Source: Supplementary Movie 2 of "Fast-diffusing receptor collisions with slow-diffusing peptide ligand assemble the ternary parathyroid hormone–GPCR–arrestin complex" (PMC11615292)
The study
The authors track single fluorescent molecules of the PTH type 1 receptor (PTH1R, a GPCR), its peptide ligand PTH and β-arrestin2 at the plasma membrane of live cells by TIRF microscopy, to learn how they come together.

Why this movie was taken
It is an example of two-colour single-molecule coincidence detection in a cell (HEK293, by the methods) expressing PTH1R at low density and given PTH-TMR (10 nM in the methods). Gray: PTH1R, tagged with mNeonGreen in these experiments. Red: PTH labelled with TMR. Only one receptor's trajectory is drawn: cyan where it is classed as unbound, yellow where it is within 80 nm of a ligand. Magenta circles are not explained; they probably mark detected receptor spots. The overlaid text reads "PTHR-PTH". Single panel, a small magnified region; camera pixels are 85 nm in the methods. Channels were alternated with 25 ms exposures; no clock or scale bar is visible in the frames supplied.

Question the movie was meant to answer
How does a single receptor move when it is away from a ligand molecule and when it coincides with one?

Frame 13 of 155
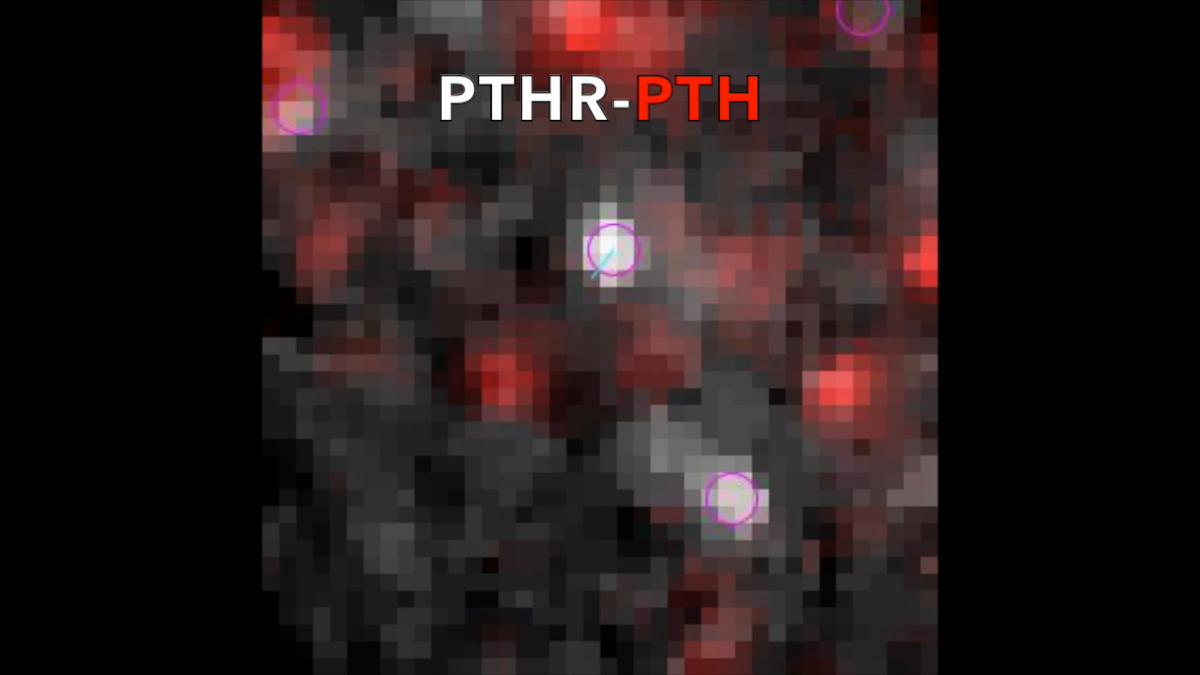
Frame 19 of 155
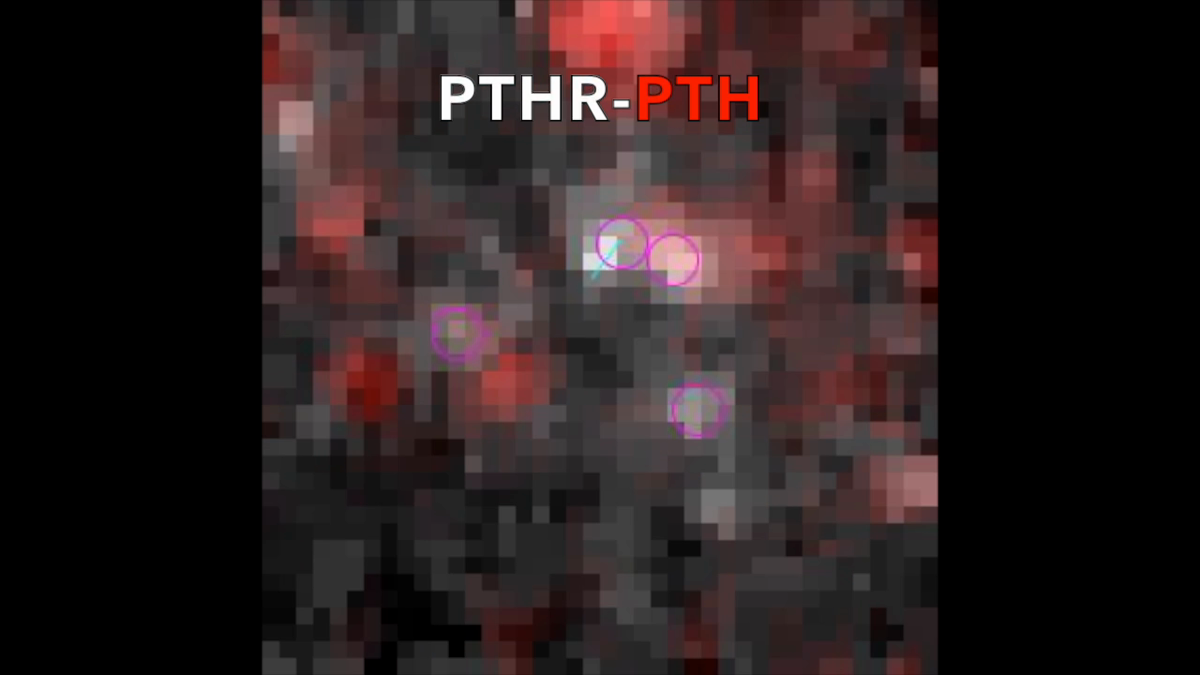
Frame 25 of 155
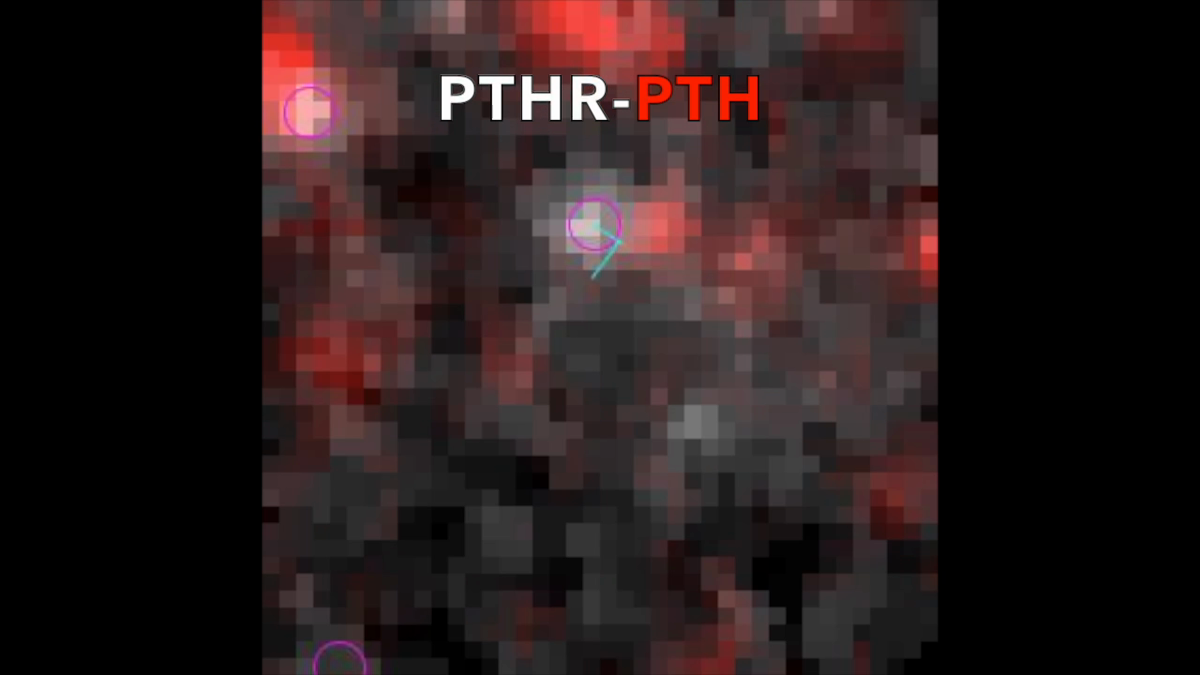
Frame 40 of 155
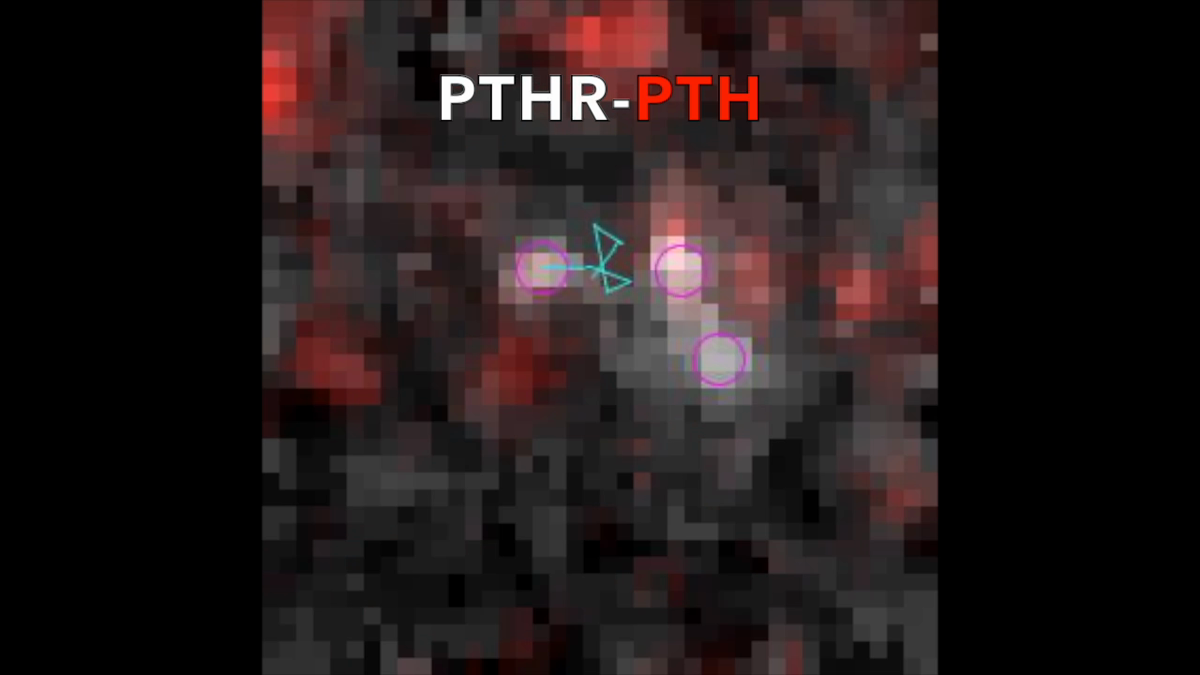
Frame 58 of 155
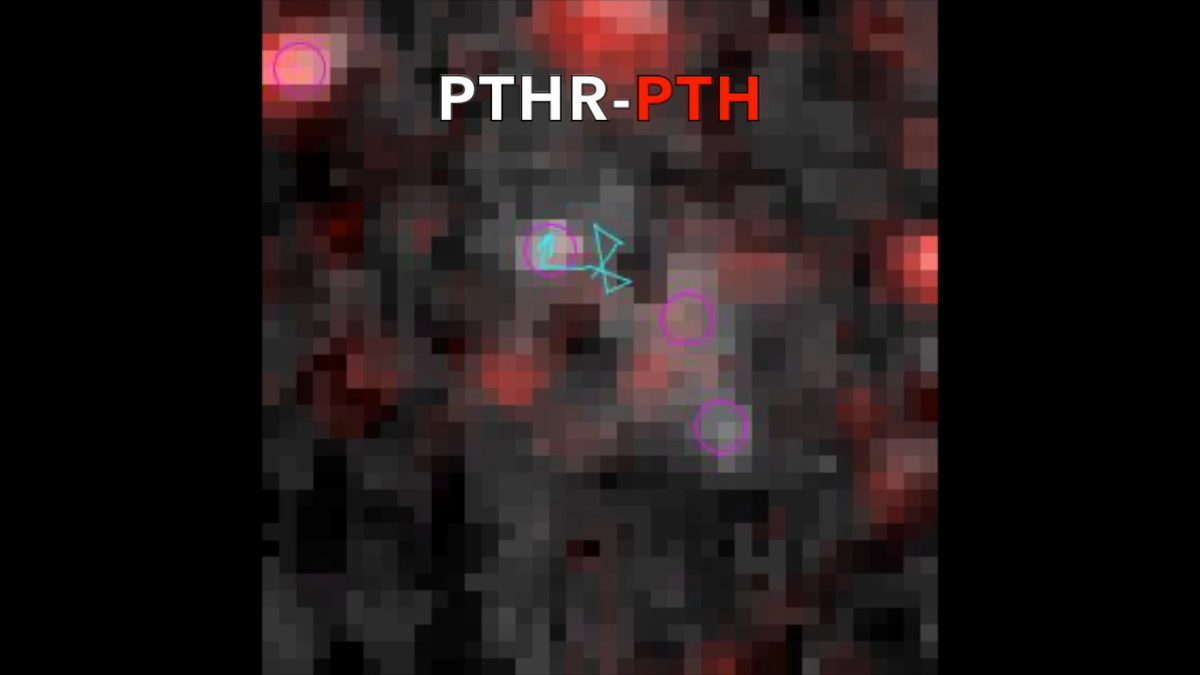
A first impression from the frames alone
Receptor walks laterally into a peptide already held at the surface, rather than capturing one from solution. Seen: a PTH-TMR spot appears early with no receptor detected on it and stays within about a camera pixel or two of one place for roughly 29 images. The tracked PTH1R then closes the gap in a few steps, and its track turns yellow as it reaches the spot. Known: peptide hormones are usually described as binding receptors from bulk solution, although amphipathic peptides can associate with membrane first. Inference: surface-held peptide plus two-dimensional search could be a route to encounter for PTH1R. Glass-adsorbed peptide or a dark receptor under the peptide would look the same.

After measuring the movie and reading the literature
Receptor drifts into an already parked hormone
In one event in this movie a hormone molecule sits still under the cell for about 1.5 seconds before a wandering receptor reaches it, which is the paper's own headline claim, although this particular molecule moves so little that it could be stuck to the glass.

PTH is a peptide hormone and PTH1R its receptor. The first reader saw a receptor walk into a peptide already waiting at the surface. For the one event drawn in this movie the pixels agree. After removing repeated frames, a PTH-TMR spot is absent in the first two images, appears at f7, and is present in 29 of 29 images to f91, about 1.45 s, with a scatter of 0.3-0.4 pixel and no detectable receptor under it. The tracked receptor stays 456-912 nm away, then closes to 122 nm at f94, when its track turns yellow.

What cannot be tested here comes first in weight. The movie cannot separate peptide on the cell from peptide on the glass, cannot see dark receptors, and cannot check the 80 nm rule because red saturates on bright receptors. Nor does it show that this is the usual route. Of 21 lasting red tracks, 9 ever meet a receptor spot; six of those meetings last one image. Of three sustained ones, one is clearly ligand-first (the drawn event), one is cut by the frame edge, and one is simultaneous. Outside the drawn event, coincidence is not clearly above randomised positions.

Measurements against the reading: the waiting spot's D is about 0.00024 um2/s, below the paper's value on glass (0.00059), its exclusion line (near 0.00085), and all cell means for receptor-interacting PTH. One short track is weak evidence: simulations at the mean cell value give so low an estimate in 8% of runs. Peptide is denser on fibronectin glass than on cells. Receptor steps do not shrink significantly after contact, although the spread over 0.4 s falls fivefold. A 418 nm jump leaves the track's identity uncertain.

For the authors' wider model, the evidence lies in their population data, which I viewed but cannot verify: PTH on receptor-free cells, equal mean mobility on top and bottom membranes, and loss after hyaluronidase.

None of this is new. It is the paper's title, the legend of this movie, step 1 of Fig 10, and Supp Fig 11A shows this very recording. Reviewers pressed the glass concern. The nearest other paper opened, PMC9437850, proposes glycosaminoglycan retention of PTHrP without imaging encounters.

Verdict: observation confirmed in 1 event; surface-held binding partly supported; already in the source. The useful remaining test is a count of ligand-first versus simultaneous encounters across cells, with position-shuffled ligands.

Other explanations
1. Peptide stuck to glass, receptor passing or pausing over it (about 35%). For: flat MSD; in simulation an estimate this low occurs in 92% of D=0 tracks, 30% at 0.0006, 19% at 0.00085, 8% at 0.0018. Supp Fig 4C: about 0.8-1.0 per um2 on fibronectin, 0.4 on PTH1R cells, 0.15 on mock cells. Movie 1, my count: about 0.1 in the analysis box, about 0.5 in the dimmest-receptor quarter, an imperfect stand-in for glass. Reviewers raised it. Against: receptor confinement after contact; top-membrane and hyaluronidase results at population level. One short track cannot decide.
2. Dark or bleached PTH1R already under the peptide (about 15%). For: the receptor channel cannot see it; PTH1R cells carry more PTH than mock cells, though that pair is marked ns. Against: PTH lands on mock cells too; no gray signal before f91. Untestable here.
3. Chance crossing without binding (overlaps rival 1). For: a free walker from the tracked start reaches 80-170 nm of this spot in 3-12% of runs; outside the drawn event coincidence is not clearly above random. Against: receptor stays near for about 0.9 s.
4. Track identity swap at f76-79: changes which receptor arrived, not the order.
5. Bleed-through or repeated frames: rejected.

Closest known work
PMC11615292 (source, opened): same event, same reading, same model. Nothing biological is left as new; what I add is this one spot's own mobility and an encounter count. PMC9437850 (opened, passages): same group, proposes glycosaminoglycan retention of PTHrP1-141 from heparin sensitivity; no single-molecule encounter, and heparin did not inhibit PTH1-34. PMC9376114 (opened, passages): simulation of bosentan captured from solution by the endothelin B receptor tail; different ligand, opposite route. PMC10170156 (not opened, title and abstract): EGFR confinement gates ligand binding; no ligand pre-attachment in the abstract.

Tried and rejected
R-G and raw-red centroids for the <80 nm rule: both biased near the receptor. Co-movement of red and gray after contact: weak (r 0.22 and 0.34, n=16) and contaminated. Red D after contact (0.003): same contamination. Step-length slowing: not significant. Movie 1 density: suggestive only, low-green area is not verified cell-free. Position-shuffled coincidence: above random overall, but not clearly so without the drawn event, and the shuffle is not time-correlated. Checks of the measures: the spot detector gives z 6.5-25 in the 29 images with the spot and 3-4 in the two without; the MSD estimator was run on simulated tracks.

